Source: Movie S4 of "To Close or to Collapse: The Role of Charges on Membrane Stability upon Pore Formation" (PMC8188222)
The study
The authors make giant unilamellar vesicles (cell-free, single-bilayer lipid spheres) from neutral and negatively charged lipids, porate them with electric pulses or detergent, and examine how membrane charge and the medium affect the response.

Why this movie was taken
It belongs to the experiments that use fluorescent membrane dyes to compare the membrane at a pore rim with intact membrane. The vesicle is POPC:POPG 1:1 (neutral and negatively charged lipid in equal amounts), with 0.1 mol% of the fluorescent lipid DPPE-Rh, so brightness reports labelled membrane. It encloses smaller vesicles. One DC pulse (3 kV/cm, 150 µs) is applied at 60 ms on the printed clock. Single greyscale epifluorescence view, so out-of-focus membrane also contributes light. The clock runs from 0 to 3180 ms over 159 frames, about 20 ms apart. There is no scale bar in the frames shown, and the vesicle size and field direction are not known here.

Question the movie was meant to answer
How does a charged vesicle respond to the pulse over time, and how is the membrane dye distributed while it does so?

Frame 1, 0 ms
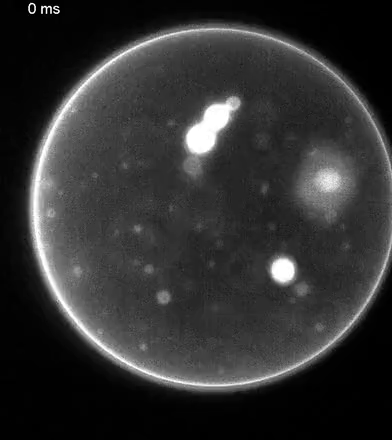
The system is a cell-free giant vesicle: one fluid bilayer, half neutral POPC and half negatively charged POPG, enclosing aqueous solution and smaller vesicles. The hydrophobic effect holds the sheet together, and the bilayer normally blocks ions, so it behaves as a thin capacitor. The coming pulse should charge it within microseconds, and the resulting electrical stress adds to membrane tension until pores open, most readily where the membrane faces the electrodes. A pore's fate is then a contest: edge tension, the cost of bending lipids around the rim, pulls it shut, while surface tension pulls it wider until outflow relaxes that tension. In other work, neutral POPC vesicles usually reseal within tens to hundreds of milliseconds, whereas PG lowers edge tension and can let pores expand until the vesicle bursts. The experiment tests which happens here.

Sixty milliseconds before the pulse, the vesicle is intact. Its outline is nearly circular, with no gap or visible undulation where it lies in view, so pressure and tension are balanced. DPPE-Rh follows that contour continuously, without obvious patches; the grey interior is mostly out-of-focus membrane above and below. The saturated inner bodies hold much more labelled lipid, probably as multilamellar or tightly packed vesicles, and could later serve as markers of internal flow.

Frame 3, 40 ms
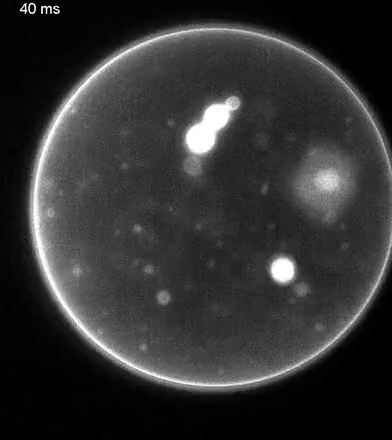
The vesicle is still at mechanical rest, 20 ms before the pulse. Its DPPE-Rh contour stays circular and unbroken where it is in view, and the enclosed vesicles hold their places apart from displacements too small to distinguish from thermal jitter. The lumen therefore shows no directed flow, as would be expected if no large pore is venting it.

This quiet stretch is the control: half the lipids carry negative charge, yet over these 40 ms the bilayer stays closed without a visible defect. Charge alone is not tearing it open here. If PG does lower edge tension, that weakness probably stays hidden until something nucleates a pore, because an intact sheet has no rim on which edge tension can act. The dye also shows no new patch or loss along the contour, so a gap or redistribution appearing just after 60 ms could reasonably be attributed to the pulse.

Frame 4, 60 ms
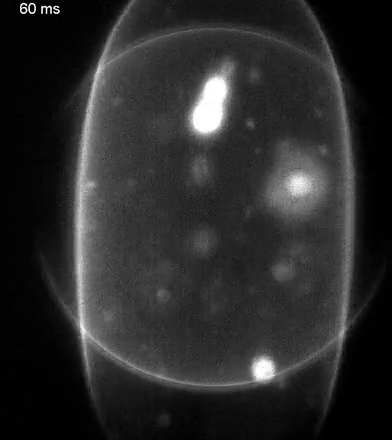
The pulse has driven the vesicle into a strongly elongated shape. Its waist has narrowed by about a quarter and both ends now extend out of view. The round outline is the same vesicle before the pulse, recorded in the same exposure, not a second membrane.

Electrical (Maxwell) stress on the charged-up bilayer probably pulled it along the field axis, as in other work when the lumen conducts better than the outside medium. The long contour is bright beside the pre-pulse ghost, suggesting the shape outlasted the 150 µs pulse.

The lumen deformed too: the hazy inner body moved toward the long axis, the bright pair shifted toward one end, and what appears to be the single bright vesicle was carried far toward the other. That fits largely volume-conserving extensional flow, though venting at an unseen end is possible. Stretching a nearly spherical vesicle this far demands extra area, so tension is probably high. DPPE-Rh shows no gap along the visible flanks; the dimmer contour reflects the split exposure, not dye loss.

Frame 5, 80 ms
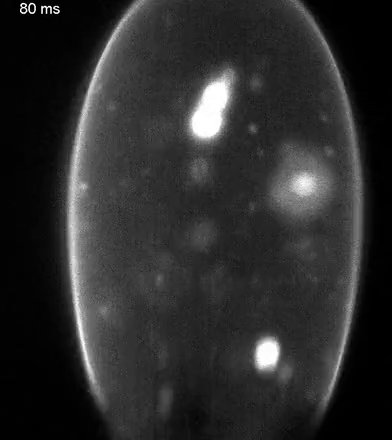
The vesicle is beginning to recoil from its pulse-driven stretch, and the pole beyond the single bright vesicle has very probably torn open. The pulse ended almost 20 ms ago, so membrane tension and bending elasticity now pull the shape back against viscous drag. The waist widens by about 5%, and the enclosed vesicles trace the reversed flow: the hazy body moves outward at the waist, while bright bodies near both ends move inward.

At that pole both sharp DPPE-Rh flanks stop short, although they continued out of view before. The haze of out-of-focus membrane is also missing in two places, as holes in the bilayer would leave it: a dark patch lies near the long axis, less than half as bright as the lumen at the opposite end, and a second begins at the broken end of the flank nearer the single bright vesicle. Rapid motion could blur a contour but would not hollow out the haze at one end only. This is a pole along the stretch axis, where the field-induced voltage should be greatest. A small vesicle there is drawn into an axial streak, indicating fast local flow, but the streak cannot show venting. No dye-rich rim is evident.

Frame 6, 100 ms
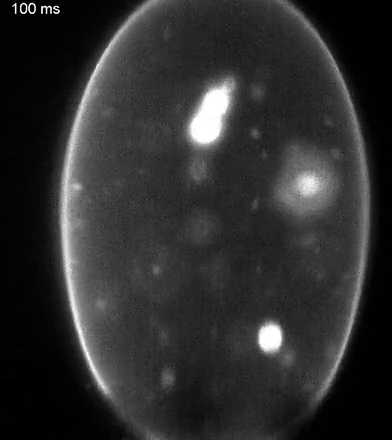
The vesicle keeps rounding up at nearly the same pace, as membrane tension and bending elasticity spend what remains of the stretch against viscous drag. Its waist again widens by about 5%. Enclosed vesicles at both ends move toward the middle, roughly in proportion to their distance from a stationary zone near the hazy body. That implies axial shortening of about 9–10%, near twice the widening, as volume-conserving recoil would give. This flow explains why the single bright vesicle moves farthest, so that asymmetry is not evidence of a pore.

The pore case rests on the membrane. Two dark patches remain at that pole, one near the long axis and one at the shoulder nearer the single bright vesicle, while the opposite end keeps its normal haze. There is probably less labelled bilayer above and below the lumen at both places, so the pulse seems to have opened at least two pores rather than one. At the shoulder the DPPE-Rh flank fades to a quarter or less of its brightness; the other flank now reaches farther round, and a faint polar contour is appearing between them. No dye enrichment is evident at either flank end.

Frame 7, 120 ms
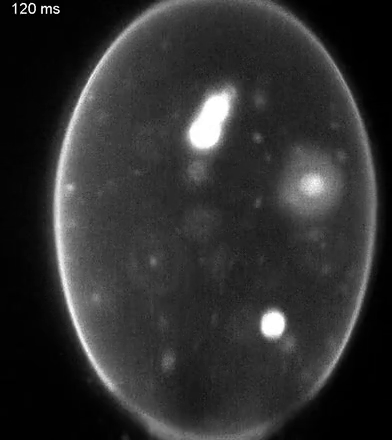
The vesicle is still springing back toward a sphere, and the recoil has slowed little. Its waist widens by another 4–5%, to roughly nine-tenths of its pre-pulse width, while the bright pair and the single bright vesicle draw about 9% closer together. This again fits volume-conserving flow driven by membrane tension and bending elasticity, with no sign of a large volume loss, although a modest leak would escape this test.

The torn pole is knitting together unevenly. A soft DPPE-Rh band now spans its end and joins the flank on the far side, and the dark patch near the long axis is smaller and less dark, so the pore there is probably closing. At the shoulder nearer the single bright vesicle the membrane has not recovered: the contour kinks and its brightness falls to about a third of the flank beside it. That gap is the best candidate for a pore still open. The band's softness is probably defocus or motion, because the contour curving in toward the opposite pole is soft as well, so its haze is not evidence of dye enrichment at a rim.

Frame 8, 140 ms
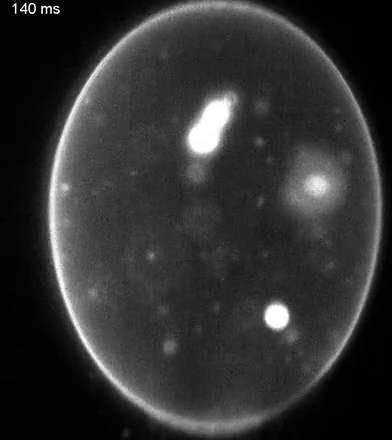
The recoil is slowing as the driving elongation runs out: the waist widens by about 3%, against 4–5% before, while the bright pair and the single bright vesicle draw about 7% closer along the axis. Both poles are now in view, so volume can be estimated roughly. The outline is about 1.3 times longer than wide, and if its cross-section is circular, the enclosed volume lies close to the pre-pulse sphere. Any pore so far has therefore probably not drained much of the lumen, although a few percent would go unnoticed.

One wound is healing and another is not. The dark patch near the long axis has almost filled in and the outward kink has smoothed, so the axial pore has probably resealed within about 80 ms of the pulse, a lifetime close to that of pores in neutral POPC vesicles (about 50 ms; PMC10919074). On the shoulder nearer the single bright vesicle, the DPPE-Rh contour still drops to about 40–45% of its neighbours, as expected if much of the bilayer above or below that stretch is missing. The thick polar band beside it is soft from defocus or motion, so its brightness cannot be read as dye gathering at a rim.

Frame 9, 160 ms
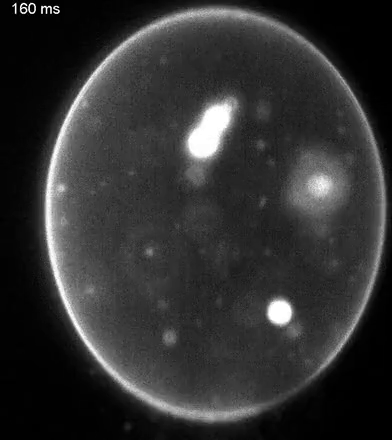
The vesicle keeps relaxing toward a sphere, but more slowly because less excess curvature remains to drive it. The waist widens by about 2.5% while the long axis and the spacing between the bright pair and the single bright vesicle each shorten by about 4%, bringing the aspect ratio from 1.3 to 1.2. If the cross-section is circular, volume is unchanged to about 1%, so fluid is being redistributed inside rather than drained on a large scale.

The internal flow is not perfectly uniform: near the torn pole, a dim vesicle closer to the axis moves inward about twice as far as the single bright vesicle near the flank. The bright vesicle lies next to the damaged shoulder, so a weak outflow there may be holding it back, though different depths could do the same.

The polar DPPE-Rh contour is now a thinner, smoother arc, and the axial dark patch is nearly gone. The shoulder has not followed: over a stretch about a fifth of the vesicle's diameter long, the contour stays at about 40% of its neighbours. The pore there has neither closed nor visibly widened. No dye-rich rim appears.

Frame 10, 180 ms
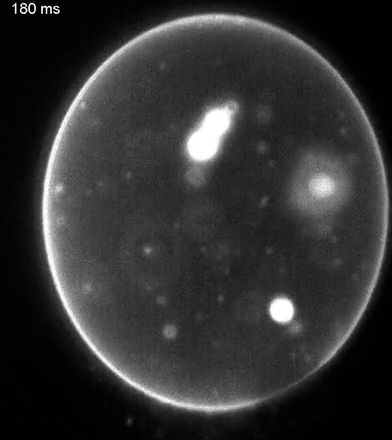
The vesicle is still relaxing toward a sphere, losing about 4% of its length while its waist widens by about 2%, so the aspect ratio falls from about 1.22 to 1.15. It has shed roughly a quarter to a third of its remaining elongation in each of the last two intervals. This near-constant fraction fits tension-driven recoil against viscous drag, with a time constant of tens of milliseconds. Estimated volume is again unchanged within about 1%, which argues against large-scale drainage.

Most small vesicles near the torn pole move inward roughly in proportion to their distance from the quiet middle, while the single bright vesicle lags. It is the body closest to the damaged shoulder, so outflow there is probably opposing the recoil flow, although a different depth is possible.

The polar DPPE-Rh contour is now sharp on both sides of the shoulder, which makes the gap itself clearer. The contour drops abruptly to less than half its pre-pulse brightness over about a fifth of the vesicle's diameter. A thin, faint line still bridges it, so the opening probably lies partly above or below focus. Neither end of the gap is brighter than the membrane beyond it.

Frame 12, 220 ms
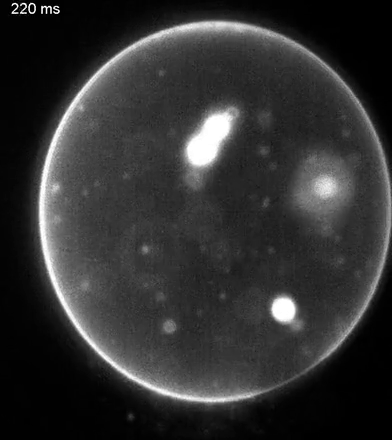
The vesicle is still rounding up, and membrane tension is not visibly running out. Over 40 ms it shortens by about 3.5% while its waist widens by about 2%, taking the aspect ratio from about 1.14 to 1.08. Roughly a quarter of the remaining elongation disappears every 20 ms, giving a time constant near 70 ms. Estimated volume is again unchanged within about 1%.

The enclosed flow is weaker but has the same pattern: the bright pair and dim vesicles move inward, and bodies beside the flanks move slightly outward. The single bright vesicle has stopped moving inward, as expected if outflow at the nearby shoulder now balances the fading recoil.

The pore at that shoulder is still open 160 ms after the pulse: the DPPE-Rh contour there remains at about 40% of its neighbours over a fifth of the diameter, without a dye-rich rim. This charged vesicle has neither resealed it nor burst.

A rounder shape of equal volume needs less area, yet no undulations appear. Some of the spare membrane may be gathering at the opposite pole, where DPPE-Rh has become thicker and brighter than before the pulse, although that pole is still moving into focus.

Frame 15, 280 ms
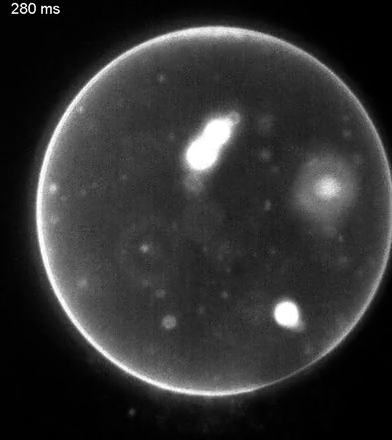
The vesicle has almost recovered its spherical shape, and the recoil is fading as the excess curvature behind it disappears. Over 60 ms it shortens by about 3% while its waist widens by roughly 1.5%, lowering the aspect ratio from 1.08 to about 1.03. The remaining elongation still decays with a time constant near 60–70 ms, although one flank now reaches the edge of view. Estimated volume again shows no measurable loss.

With the recoil flow nearly gone, the leak shows through. Most dim vesicles still follow the weak inward flow at both ends, but the single bright vesicle now moves the other way, speeding up toward the damaged shoulder and closing on a dim companion. Outflow through the shoulder pore probably draws it. The DPPE-Rh contour there is still a gap about a fifth of the diameter wide, no narrower than before, with ends no brighter than the membrane beyond.

At the opposite pole DPPE-Rh is clearly building up: a thickened arc is now about a third brighter than the same membrane before the pulse. It could be spare bilayer folded or tubulated there, or dye concentrated in a single sheet.

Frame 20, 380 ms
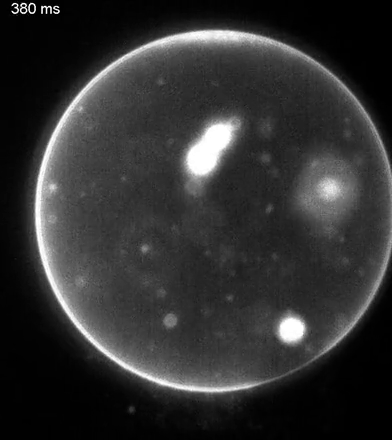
The vesicle has all but finished rounding up. It shortens by about 2% while its visible flank moves slightly outward, bringing the aspect ratio from about 1.03 to within measurement error of a sphere. Its width is partly out of view, so a volume loss of 1–2% could be missed.

The lumen has not come to rest, because the shoulder pore is venting it. The single bright vesicle nearly doubles its speed toward that shoulder, hiding its dim companion in its glare. The bright pair moves the same way, farther than shortening predicts, and several dim vesicles between them follow, while bodies near the opposite flank hardly move. Fluid is converging on the pore, probably driven by membrane tension. The gap in the DPPE-Rh contour still spans about a fifth of the diameter 320 ms after the pulse, so it is neither running away toward bursting nor closing. That balance fits a pore held open by surface tension against a weak edge tension. Its ends show no dye enrichment.

The arc at the opposite pole is brighter again, and its core begins to saturate.

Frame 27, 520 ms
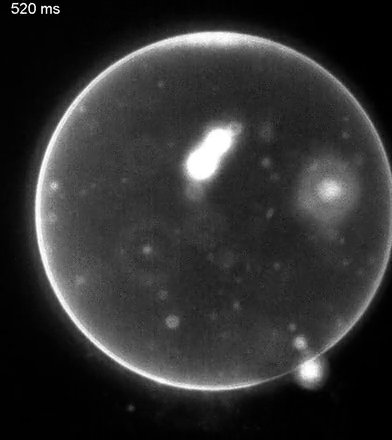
The charged vesicle is expelling its contents: the single bright vesicle leaves the lumen through the shoulder pore, more than 400 ms after the pulse. Its leading edge reaches the contour by about 440 ms, it moves fastest at 460–480 ms, and its centre is outside from about 500 ms. One or two dimmer vesicles line up behind it, and others drift toward the exit, faster the closer they are, as fluid converges on the outlet. Membrane tension probably drives this outflow by raising internal pressure. The diameter falls by about 0.4%, or roughly 1% of the volume.

The body passes easily because the pore is much wider than it is: the gap in the DPPE-Rh contour still spans about a fifth of the diameter. A thin line at about 40% of normal brightness crosses the exit, so the pore probably lies partly above or below focus and may be wider than its profile. No dye-enriched rim is visible. In other work POPC macropores last about 50 ms and 50% PG nearly halves edge tension (PMC10919074), so PG may be slowing closure.

The bright arc at the opposite pole has grown into a cap, probably taking up membrane as the sphere shrinks.

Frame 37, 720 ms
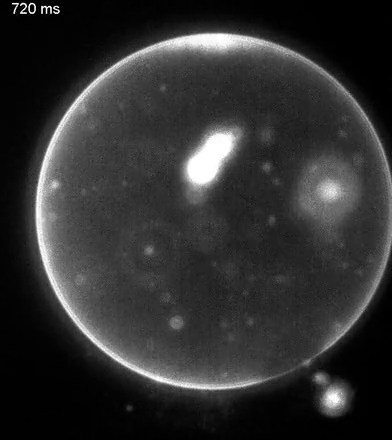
The pore is still passing lumen contents: a second vesicle follows the first through the same shoulder gap at about 620 ms, and a third, smaller one reaches the contour by 720 ms. Using one exit fits one persistent hole, and the gap in the DPPE-Rh contour still spans about a fifth of the vesicle's diameter, hardly narrower than before. The giant vesicle's diameter falls by about 0.6%, and the bright pair shifts toward the exit. If it remains spherical, it has lost roughly 1.5–2% of its volume in 200 ms, with membrane tension probably still driving the flow.

The outflow may be weakening. The third vesicle nears the contour at about half the second's speed, so tension may be relaxing, although different depths could mislead. The nearly constant gap gives little support to a narrowing pore yet. Outside, the first vesicle slows as the jet spreads.

DPPE-Rh shows no enriched rim; the spot on the contour is the third vesicle. At the opposite pole the cap keeps thickening while the sphere loses area, as expected if spare bilayer is being packed there.

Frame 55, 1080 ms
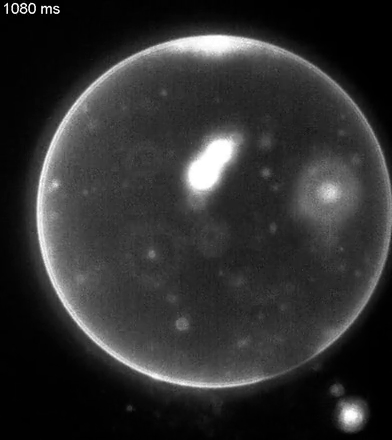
The charged vesicle is still losing volume a full second after the pulse, but its pore has begun to close. The gap in the DPPE-Rh contour narrows from about 20% of the vesicle's diameter to about 16–17%, and its edges draw in from both sides. Edge tension is therefore starting to win as outflow relaxes surface tension. Diameter falls by about 0.9%, or roughly 2.5% of volume over 360 ms, a slightly lower rate than before. Inside, dim vesicles drift steadily toward the shoulder right up to 1080 ms, with the bright pair following slowly, so the outlet is still open.

The third vesicle clears the contour by 780 ms, then stalls just outside from about 840 ms, while the first two roughly halve their speed as they move away. Falling pressure behind a narrowing pore would explain this, and so would jet spreading; the stalled vesicle may also lie off the jet or be tethered to the bilayer. No fourth vesicle exits.

The gap's edges are no brighter than the membrane beyond them. At the opposite pole the saturated cap has nearly doubled in area and thickened toward the lumen.

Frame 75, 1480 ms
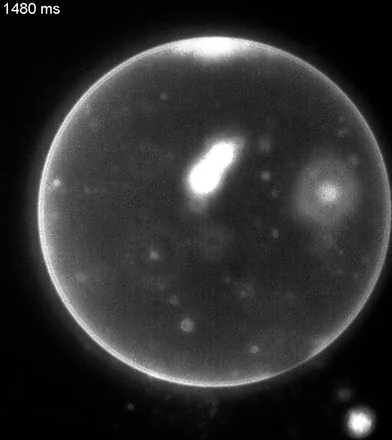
The pore is closing slowly while the vesicle keeps draining, 1.4 s after the pulse and without bursting. The gap in the DPPE-Rh contour shrinks from about 16–17% to about 12% of the diameter, and the faint line bridging it brightens to about half that of its neighbours. The vesicle's diameter falls by about 0.6%, so if it is spherical it has lost roughly 2% of its volume in 400 ms. Slow closure paced by leak-out is the usual long phase of a macropore's life in other vesicles (PMC9710609).

The lumen confirms that the outlet still works: the dim vesicle nearest the exit shoulder advances steadily and becomes sharper as it changes depth, while vesicles farther away and the bright pair move in the same direction but only about a third to half as far. Outside, the first vesicle slows further and the second dims as it leaves focus. Jet spreading and the narrowing pore could both contribute.

The closing edges stay within about 10% of the brightness of nearby membrane. The opposite cap still grows and bulges toward the lumen, where it probably stores bilayer the smaller sphere no longer needs.

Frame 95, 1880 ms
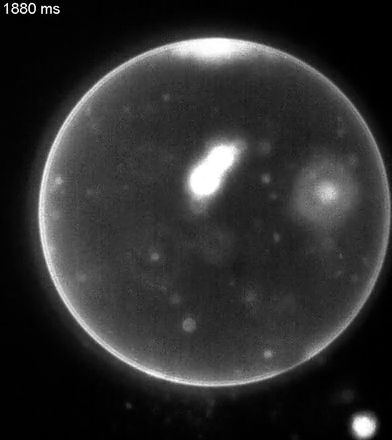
The pore is nearing closure but still passes fluid 1.8 s after the pulse, and the charged vesicle keeps deflating gently instead of bursting. The gap in the DPPE-Rh contour has halved, from about 12% to 6% of the diameter, and the membrane across it has recovered to about two-thirds of its neighbours' brightness. Diameter falls by about 0.4–0.5%, roughly 1.3% of the volume, slower than before. The dim vesicle nearest the exit shoulder still advances at a nearly constant pace, perhaps because it is moving closer to the weakening outlet. Those at intermediate distance move about a third to two-thirds as far, while distant ones and the bright pair barely shift. It has not exited.

Summed since 380 ms, the losses reach about 8% of the volume, so the spherical surface has shrunk by nearly 6%. That exceeds what bilayers in other work usually stretch elastically. Membrane has therefore probably been packed away, and the saturated cap opposite the pore is the obvious store. In deflated DOPC:DOPG vesicles, excess area goes into inward nanotubes (PMC6081385); here the cap thickens inward too, though no tubes are resolved. Its growth has almost stopped.

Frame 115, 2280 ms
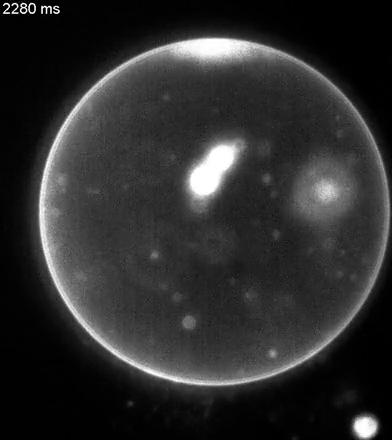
The pore closes, about 2.1 s after the pulse. Across the shoulder, the DPPE-Rh contour recovers from about 70% of its neighbours' brightness to about 80% by 2000 ms and 93% by 2120 ms, and the gap is undetectable by 2180 ms. The flow stops with it: the dim vesicle nearest the exit advances until roughly 2080–2140 ms, then halts short of the membrane. Vesicles farther inside stop converging too; several drift slightly away from that pole in the second half, while the bright pair stays put, so this is not whole-field drift. Diameter falls by only about 0.3%, perhaps 1% of volume.

Edge tension has probably closed the rim now that outflow has relaxed the surface tension opposing it. Because contour and flow recover together, a hole merely sliding out of focus is unlikely. The weak backward drift has no clear cause; slow circulation is possible.

Outside, the first expelled vesicle barely moves, as expected once the jet ends. No bright scar is left at the shoulder. The opposite cap stops growing as the vesicle stops shrinking, which fits a store of surplus membrane.

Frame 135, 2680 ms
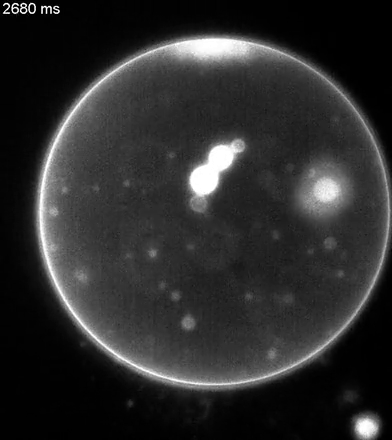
The vesicle has stopped draining, which strengthens the case that its pore resealed. The dim vesicle nearest the exit shoulder stays put, the newest expelled one outside hardly moves, and the diameter shows no measurable loss over 400 ms. Only a faint drift away from the outlet persists among some inner vesicles. An open pore with no driving pressure could look equally quiet, but it should not last: once surface tension is spent, edge tension has no opponent and shrinks the rim. Small pores that leak only ions would still escape notice.

Many bodies change sharpness together because the focal plane shifts relative to the vesicle, so this is not membrane remodelling. The new section resolves the bright pair as two touching round bodies with a thin-walled vesicle at each end, probably an adhering chain. It also samples a slightly different level of the giant bilayer, where the DPPE-Rh contour is again unbroken at the shoulder, without a bright rim or scar.

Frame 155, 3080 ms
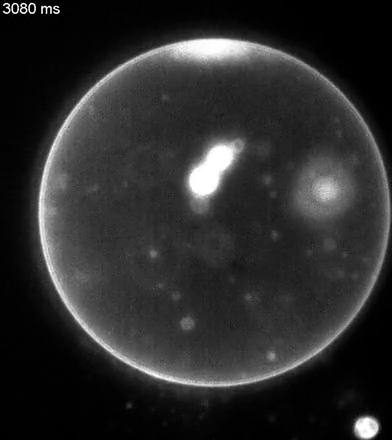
The charged vesicle has settled into a closed, quiescent sphere, with no measurable change in diameter 3 s after the pulse. Inner vesicles hold their places, and the bright expelled one stays put outside. The dim vesicle nearest the exit shoulder shifts toward the membrane by less than 1% of the diameter, within what diffusion or refocusing could produce. The shoulder keeps the same DPPE-Rh brightness as its neighbours even as the focus changes, so the closed pore has not reopened. Pores too small to see could still leak ions.

Another focal excursion blurs and then partly sharpens the inner chain and the giant contour, so those changes are not remodelling. It resolves the bright expelled vesicle as a body with brighter internal spots, supporting a multivesicular or multilamellar structure.

Equal PG and POPC therefore allowed a prolonged leak without collapse here. The former pore leaves neither a scar nor accumulated dye. The cap at the opposite pole persists, saturated and no longer growing, so that store of membrane or dye does not spread back over the sphere within about a second of closure.

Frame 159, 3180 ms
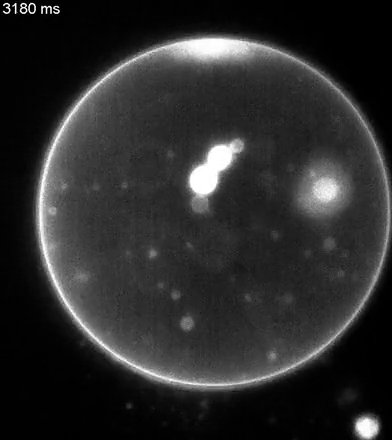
The charged vesicle ends the record as a closed, resting sphere, 3.1 s after the pulse. The inner chain, the dim vesicle nearest the exit shoulder and the expelled vesicle all hold their positions, so neither a jet nor internal circulation is detectable. That again fits a resealed macropore, though not necessarily restored ion impermeability.

The visible changes are optical: the focal plane shifts, sharpening the chain's thin-walled end vesicles while blurring the expelled one's internal spots, as expected for bodies at different depths. The giant contour looks sharper, but its diameter is unchanged, so the vesicle neither swells nor shrinks.

DPPE-Rh runs past the former pore at the same brightness as its neighbours, without a lasting scar or dye-rich patch. The saturated cap opposite remains, so the vesicle ends with its label unevenly arranged even though its outline is round and closed.

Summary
The cell-free vesicle is a fluid, half-charged bilayer. Electrical stress opens pores in it, edge tension closes them, and surface tension drives outflow that keeps them open. It was round and intact until the 60 ms pulse stretched it. Tension and bending elasticity then rounded it up with a time constant near 70 ms, almost completely by 380 ms. One pole was probably torn in at least two places: a dark patch near the axis filled in by about 160–180 ms, while a gap on the neighbouring shoulder stayed open. That gap spanned about a fifth of the vesicle's diameter until about 700 ms, narrowed to 16–17% by 1080 ms, 12% by 1480 ms and 6% by 1880 ms, and was gone by about 2180 ms. The bright enclosed vesicle left through it at about 500 ms, two more followed by 780 ms, and others converged there until about 2.1 s. By the end the diameter was about 3% below its starting value, or roughly 8% of volume.

DPPE-Rh meanwhile built up at the opposite pole: absent at 120 ms, clear at 280 ms, a saturated cap by 1480 ms, no longer growing after about 1.9 s and still present at 3180 ms.

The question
Largely answered for this vesicle. It stretches, recoils (60–280 ms), leaks through one macropore for about two seconds and reseals without bursting. In other work POPC macropores last about 50 ms, and 50% PG lowers edge tension from about 40 to 23 pN (PMC10919074), so slow closure fits a weak edge. One vesicle cannot establish the effect of charge.

At the pore, DPPE-Rh shows no enrichment: the gap's edges stay within about 10% of the nearby membrane at optical resolution, and closure leaves no bright scar. The authors' caption likewise calls the rim fluorescence homogeneous. A thin faint line bridges the gap, so the pore probably lies partly out of focus; its profile is a minimum width, and enrichment confined to a very thin rim could be blurred away. Elsewhere the dye did become uneven, at the cap (compare 0, 280, 1480 and 3180 ms). Epifluorescence cannot tell stacked or folded membrane there from higher dye concentration per area.

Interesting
The far-pole cap probably stores membrane left over as the sphere's area fell by nearly 6%, as folds, tubes or small vesicles. It grew while the vesicle shrank and stopped when it stopped. Local dye enrichment is an alternative. In the authors' neutral POPC vesicle (Supplementary Movie 5) the side opposite the pores also brightens straight after the pulse, so a bright far side need not require a charged vesicle. I am confident of the cap, but not of its structure. Confocal z-stacks with two chemically different membrane dyes would help: excess bilayer should brighten both.

The leak outlasted shape recovery by well over a second, and a nearly round outline hid a large hole: what gave it away was contour brightness, not shape. I am confident of the pore until about 2 s. Adding membrane-impermeant dye outside at set delays, across PG fractions, would test pore lifetime and later permeability.

Faint particles lie outside the torn pole; one is distinct from about 140 ms and persists to 3180 ms, with none visible there before the pulse. They are probably expelled contents or shed membrane, supporting the early polar pore. My confidence is moderate, since they may have drifted into focus. Faster confocal imaging with separately labelled lumen and membrane would distinguish these.

